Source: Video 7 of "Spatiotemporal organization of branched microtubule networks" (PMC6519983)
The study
The authors use Xenopus laevis egg extracts, a cell-free cytoplasm, to study branching microtubule nucleation, in which new microtubules arise from the sides of existing ones, and the parts played by TPX2, augmin and the nucleator γ-TuRC.

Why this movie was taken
It is one of the two-color solution exchange experiments. Microtubules were first made for 10 min in augmin-depleted extract (label "Haus1 ID"; ID, immunodepletion) with Alexa-488 tubulin, shown blue, on a coverslip coated with a TPX2 fragment that holds microtubules. Soluble proteins were washed out and γ-TuRC-depleted extract ("XenC ID"), containing TPX2 and augmin, was added with Cy5 tubulin, shown red. EB1-mCherry, shown green, marks growing plus-ends. Both extracts contained RanQ69L, to induce nucleation, and vanadate, to stop motor-driven sliding. Single panel, TIRF microscopy. The printed clock counts from the exchange and runs from 240 to 380 s in the usable frames; the frame interval is not stated. Scale bar 10 µm.

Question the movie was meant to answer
What happens on and around the pre-formed microtubules after the exchange, does any new microtubule growth appear, and where?

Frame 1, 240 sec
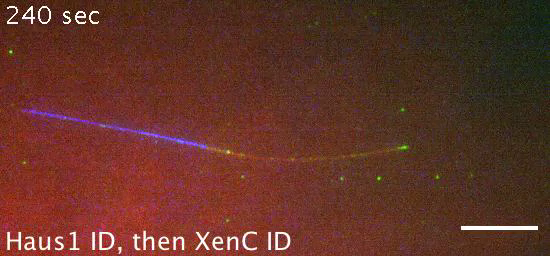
In this cell-free cytoplasm, a microtubule can act as a platform for making others. From other work, TPX2 binds the lattice, augmin docks there and recruits γ-TuRC, and γ-TuRC templates a daughter that grows at a shallow angle with its mother's polarity. Here the ingredients are split in time. The Alexa-488 microtubule formed with TPX2 and γ-TuRC but no augmin; the second extract brings augmin and more TPX2 but no γ-TuRC. Branching would therefore need γ-TuRC that had stayed on the old lattice from the first step, so the test is whether γ-TuRC can load there without augmin.

At 240 s, the old microtubule is elongating from its plus end. Its roughly 24 µm Alexa-488 segment continues into about 26 µm of Cy5 polymer, tipped by an EB1 comet. If growth began at the exchange, that is about 6–7 µm/min, so the new extract has polymerizable tubulin and EB1. The opposite end, without a visible Cy5 extension, is the minus end. No Cy5 branch leaves the old segment's side. An EB1 spot lies on the new lattice just past the junction, and others lie off the filament; one frame cannot tell whether any marks a growing end or just stuck protein.

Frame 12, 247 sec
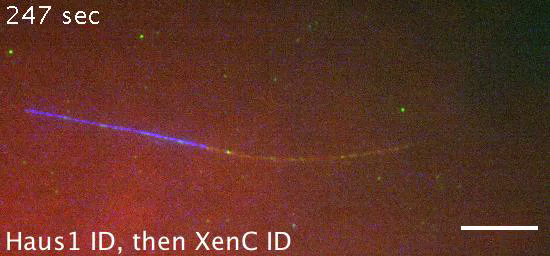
The microtubule's plus end has probably stopped growing. It adds about half a micron by 243 s, still near 9 µm/min, even as its EB1 comet falls to roughly a third; by 247 s hardly any EB1 remains above lattice level and the Cy5 polymer ends no farther on. EB1 is known to recognise the GTP-like lattice behind a growing end, so its loss suggests that tubulin addition slowed and hydrolysis caught up. In a tubulin washout assay, rapid shrinkage began once end binding by EB proteins fell to about 20% of its maximum [PMC4829414]. This tip has dropped that low, but no clear shortening has occurred, so a pause fits better than catastrophe so far. The faint tip might instead have lifted out of the TIRF field; general bleaching is unlikely, since a nearby EB1 spot stays bright.

The EB1 spot just past the junction has not moved, which argues against its being a branch's plus end. Off-filament spots stay put, fade or appear without travelling or trailing Cy5 polymer, more like bound protein than growing ends. The Alexa-488 segment still has no Cy5 branch, so there is no sign yet of usable γ-TuRC on it.

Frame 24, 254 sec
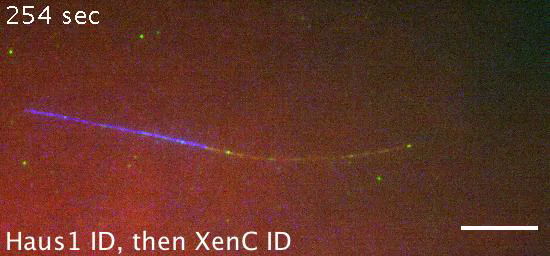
The microtubule's plus end has held its position and is binding EB1 again. A weak EB1 signal reappears at the tip by 250 s and is bright at 254 s, so the earlier loss was a transient lapse that did not lead to catastrophe. The Cy5 polymer has lengthened by a few tenths of a micron at most, whereas the earlier average rate would have added about 0.7–0.8 µm. The end has probably paused and is rebuilding a GTP-like cap, perhaps just before growth resumes. The tip dipping back into the TIRF field, or EB1 sticking there, would look similar, and only forward movement can separate these.

Off the filament, EB1 spots again brighten or vanish in place, including loss of the bright one near the tip, consistent with binding and release. A faint spot beside the Alexa-488 segment at 250 s is gone by 254 s and left no Cy5 polymer, so it gives no evidence of a branch.

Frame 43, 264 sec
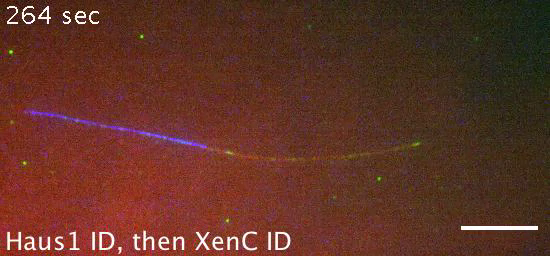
The plus end has resumed growth, so the returning EB1 did mark a cap being rebuilt. The EB1-tipped end moves forward at each step from 254 to 264 s, gaining about 1.2 µm with Cy5 polymer behind it, or roughly 7 µm/min, close to the average inferred since the exchange. EB1 is modest at first and forms a longer comet by 264 s. In other systems, faster growth leaves a longer GTP-like region before hydrolysis catches up, so the end is probably regaining speed, though one elongated comet is thin evidence. This steady advance makes EB1 sticking to a stalled tip unlikely and favours a brief pause over catastrophe.

The extract therefore still supports elongation, yet the Alexa-488 segment shows no Cy5 branch. EB1 specks on it are faint and do not travel away, and the spot past the junction stays put. Off the filament, bright EB1 spots appear at 257 s and vanish by 261 s without trailing polymer, consistent with transient binding.

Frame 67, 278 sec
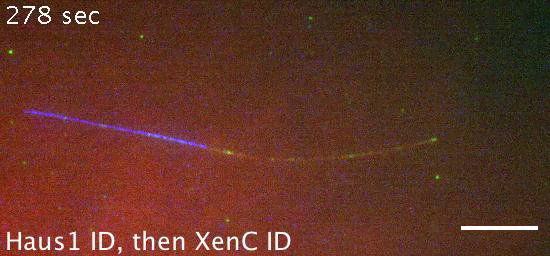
The plus end keeps growing without another pause, and faster than just after the first lapse. The EB1-tipped end advances at every step, adding about 2.3 µm in 14 s, or roughly 10 µm/min, about one and a half times the rate of the restart. The lengthened comet at 264 s thus came before faster growth, in line with other work in which faster ends recruit more EB protein [PMC4829414]. The comet brightens and dims while the end advances, however, and is compact at 278 s, so its shape does not report speed step by step.

Tubulin supply is therefore not what prevents branching. Neither the Alexa-488 segment nor the newer Cy5 lattice carries a side branch, as expected if augmin and TPX2 have no usable γ-TuRC to recruit. The minus end stays put, and EB1 on the lattice near the junction remains fixed.

Near the Alexa-488 segment, one off-filament EB1 spot fades and returns at the same site, and another flashes at 275 s without leaving polymer. Near the growing tip, a spot present since 240 s goes dark by 275 s and one at a nearby site brightens by 278 s. Repeated binding to surface-bound material is likelier than nucleation.

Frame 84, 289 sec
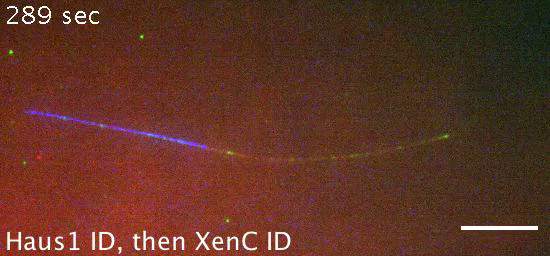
The plus end is still growing, but unevenly, and its EB1 cap varies along with it. The tip gains about 1.6 µm in 11 s, or roughly 9 µm/min, close to the previous 10. Most of that comes after 282 s, when EB1 at the tip is faint and the end has advanced only about 0.3 µm. By 285 s a bright, elongated comet has formed, and at 289 s a dimmer one is still advancing. This pairing fits a brief slowing followed by rebuilding of the GTP-like cap, a milder version of the earlier lapse, though steps this small are near the measurement error.

The Alexa-488 segment still has no Cy5 branch. EB1 specks on it recur at the same sites, so they are probably lattice-bound protein. A Cy5 speck becomes clear at 289 s about 6 µm from the old lattice, without EB1 or a filament; a tubulin aggregate landing on the surface is likelier than nucleation. The EB1 spot a few microns from the tip, bright from 278 s at a site that had also held EB1 at 240–243 s, goes dark by 289 s without leaving polymer, again like repeated binding and release.

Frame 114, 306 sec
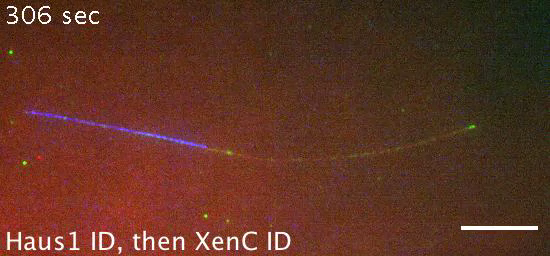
The plus end is in its fastest run so far, with no sign of the lapses seen earlier. It advances at every step and gains about 3.6 µm in 17 s, roughly 12–13 µm/min against about 9 before. EB1 stays at the tip throughout, dimmer at 299 s, elongated at 303 s and compact at 306 s. Because the end keeps moving through these changes, comet shape again does not track speed over single steps. The cap is probably being renewed faster than hydrolysis erodes it; why growth sped up is not visible here.

The Cy5 extension is now about 35 µm, longer than the Alexa-488 segment, yet neither carries a side branch. This microtubule offers more lattice and ample tubulin, so a lack of usable γ-TuRC remains the likeliest limit.

The Cy5 speck has stayed put without growing, supporting an aggregate. Off-filament EB1 spots, including one flashing beyond the plus end at 292 s, come and go without leaving polymer.

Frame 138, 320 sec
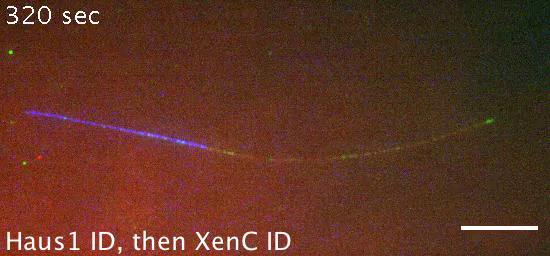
The plus end is still elongating, but its fastest run has eased. The EB1-tipped end gains about 2.4 µm in 14 s, roughly 10 µm/min, against 12–13 before. The advance slackens a little after 313 s and the comet is compact at 317 s, but this dip is near measurement error and movement continues by 320 s. The tip is probably fluctuating around a fairly constant rate while its GTP-like cap is renewed; there is no pause or loss of EB1 like that at 247 s.

The Alexa-488 segment keeps its length and minus-end position and still bears no Cy5 branch, nor does the roughly 38 µm Cy5 extension. The long-lived EB1 spot past the junction has dimmed in place to about half its first brightness by 320 s without moving, which further argues against a daughter plus end. A long-lasting EB1 spot on the surface has not dimmed, so release fits better than bleaching.

Off the filament, two EB1 spots on the side of the extension's convex bend disappear, one by 310 s and one by 317 s, leaving no polymer. Nothing points to new nucleation.

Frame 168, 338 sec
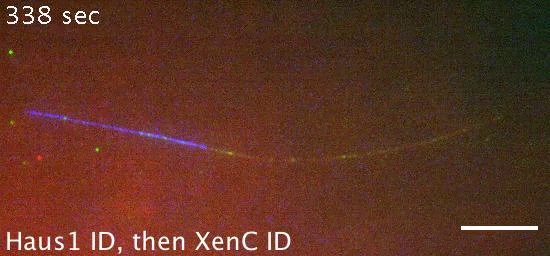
The microtubule's plus end has slowed and probably paused again, losing most of its EB1 as it did at 247 s. From 320 to 327 s it keeps a clear comet and the tip gains about 1 µm, near its earlier rate. From 327 to 334 s it adds only a few tenths of a micron while EB1 dims, and by 338 s almost none remains at an end that has not clearly moved. GTP hydrolysis has probably caught up with slowing tubulin addition, eroding the cap. Without clear shortening, this is not yet a catastrophe, and the tip lifting from the TIRF field remains possible.

The EB1 spot past the junction recovers only partly after 324 s, to a little over half its first brightness, at the same place. It is probably exchanging protein at a site that holds less EB1 than before. Beside the Alexa-488 segment, one EB1 spot is present only at 324 s, and another, a few microns off, brightens in place by 331 s and persists; neither gains Cy5 polymer. A bright Cy5 speck without EB1 also appears at 324 s several microns from the extension and is gone by 327 s, like a tubulin aggregate passing near the surface. The old lattice remains unbranched.

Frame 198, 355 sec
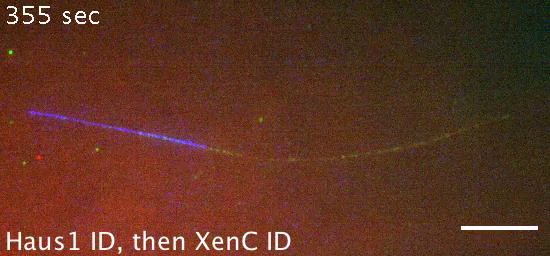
The microtubule's plus end has survived its second lapse: it paused without catastrophe and has now edged forward again. From 338 to 348 s the tip holds its position within error, carrying almost no EB1. In a washout assay elsewhere, ends that had lost about 80% of their EB binding began rapid shrinkage [PMC4829414], so this end's survival suggests that something else stabilises it, if it is really so bare. By 352 s it lies about 1 µm farther on with weak EB1, and it gains little more by 355 s. Averaged over the interval, that is only about 3–4 µm/min, well below the earlier 9–13. A partly rebuilt GTP-like cap probably allowed a short restart, but without a bright comet sustained growth is not established. The apparent step could also reflect a faint tip re-entering the TIRF field.

EB1 past the junction drops by 345 s to about a quarter of its first brightness and stays low, while weak patches along the Cy5 lattice change from frame to frame. These fit transient lattice binding; none diverges as a branch. Off the filament, one spot about 7 µm from the extension lasts from 341 to 345 s, and another appears at 355 s, neither with Cy5 polymer. The Alexa-488 segment remains unbranched, so there is still no evidence that it retained usable γ-TuRC.

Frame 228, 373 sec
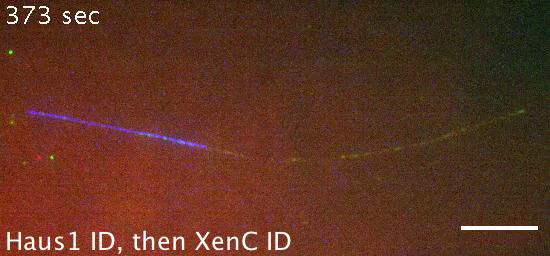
The microtubule's plus end has restarted growth for a second time, so the advance seen at 352 s was followed by a further pause and then genuine recovery. The tip barely moves from 355 to 362 s while carrying weak EB1. By 366 s EB1 is bright and the end has begun to advance, gaining about 1.9 µm between 362 and 373 s, or roughly 11 µm/min, close to its earlier pace. As after the first lapse, a rebuilt GTP-like cap probably accompanies renewed tubulin addition. EB1 dims at 373 s but the tip still advances.

Stretches of the Cy5 lattice nearly vanish by 369–373 s. The older Cy5 polymer has by now lost about half its 240 s signal, probably by bleaching, so a small lift of this loosely held bend from the TIRF field, or noise alone, could hide it. The distal part stays in place and keeps growing, which argues against severing.

Near the Alexa-488 segment, the EB1 spot that had persisted is gone by 362 s. Another appears at 366 s near the Cy5 speck and stays fixed without polymer, consistent with surface binding. Even with elongation restored, the old lattice remains unbranched.

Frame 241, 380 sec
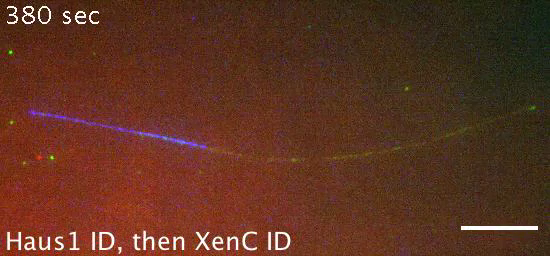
The microtubule's plus end continues its recovered growth. Its EB1-tipped end advances at both steps and gains about 1.4 µm in 7 s, or roughly 12 µm/min, so EB1 dimming at 373 s did not signal another lapse. The faded stretches of the Cy5 lattice return to their earlier faint, patchy level by 380 s, joining old and new polymer along the same bend and arguing against severing.

Despite two lapses, the extension has grown from about 26 to 44 µm since 240 s, averaging 7–8 µm/min, yet no daughter has emerged from either lattice. An EB1 spot about 7 µm from the extension has no Cy5 polymer and sits where one flashed at 341–345 s, and those near the Alexa-488 segment stay fixed. In the study's companion movie (Video 6), a segment also made without augmin, then given extract with augmin and γ-TuRC, carries Cy5 branches by about 105 s after the exchange. Elongation without branching at 240–380 s therefore suggests that TPX2 alone did not leave usable γ-TuRC on the old lattice for later augmin. γ-TuRC is unlabelled, however, and one microtubule over 140 s cannot exclude rare or later branching.

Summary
In this cell-free cytoplasm, a microtubule extends at its plus end by adding tubulin. It may also, as known from other work, gain daughters when TPX2 and augmin recruit γ-TuRC to its side. Only extension appeared here. At 240 s the Alexa-488 microtubule already carried about 26 µm of Cy5 polymer. By 380 s this had reached about 44 µm, averaging 7–8 µm/min.

Growth was uneven. The end paused with EB1 lost around 243–250 s, resumed by 257–264 s at about 6 µm/min, rose to about 10, and ran fastest, 12–13 µm/min, from 289 to 306 s. It slowed and lost most EB1 by 338 s, edged forward at 352 s and grew steadily again from about 366 s. The GTP-like cap probably eroded and was rebuilt, with neither lapse becoming a catastrophe. The older Cy5 polymer lost about half its signal, probably by bleaching. Stretches that nearly vanished at 369–373 s returned to a faint, patchy level, which argues against severing. EB1 spots off the filament came and went, often at the same sites, without polymer.

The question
After the exchange, the pre-formed microtubule elongates from its plus end. No Cy5 branch leaves either lattice, and no new filament appears nearby. The frames at 240, 264, 306, 338 and 380 s show this, and EB1 at the advancing tip shows that the second extract supports growth.

The movie answers clearly what happened to this microtubule, but only partly why. A useful comparison is the companion movie (Video 6). There, a segment also made without augmin received extract with augmin and γ-TuRC but no TPX2, and Cy5 branches were visible by about 105 s after the exchange, many by 175 s. Such a segment can therefore branch when augmin comes later, and 240–380 s is not too early to look. The result here fits TPX2 without augmin leaving no usable γ-TuRC on the old lattice. γ-TuRC is unlabelled, however, so absent and inactive complexes look alike. There is one microtubule, nothing before 240 s, and no test that this particular γ-TuRC-depleted extract branches once γ-TuRC is restored.

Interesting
First, the plus end twice lost most of its EB1, the second time for about 10 s, and recovered without clear shrinkage. After tubulin washout elsewhere, rapid shrinkage began when EB binding fell to about 20% of its maximum [PMC4829414], and this tip fell about that low or lower. A rescue factor or TPX2 may stabilise a nearly capless end. I am moderately sure of the pauses but not the cause, since the tip could have left the TIRF field. Faster imaging with alternating epifluorescence, with and without added TPX2, would test this.

Second, EB1 stayed at one place about 3 µm past the old–new junction, dimmed to about half by 320 s, partly recovered, and was down to about a quarter or less from 345 s. A surface EB1 spot did not dim, so release is likelier than bleaching. It could mark GTP-like tubulin, a lattice defect or stuck protein. The persistence and decline are clear, the meaning uncertain. Photobleaching recovery and an EB1 mutant unable to bind the lattice could separate these.

Third, the outer Alexa-488 end receded by about 0.6 µm between 240 and 380 s, more than half of it in the first 20 s, while the junction stayed within 0.1 µm. The rest of the segment kept its brightness, so bleaching is unlikely; slow minus-end loss or a lifted end remain possible. Longer recordings with a minus-end marker such as a CAMSAP would help.

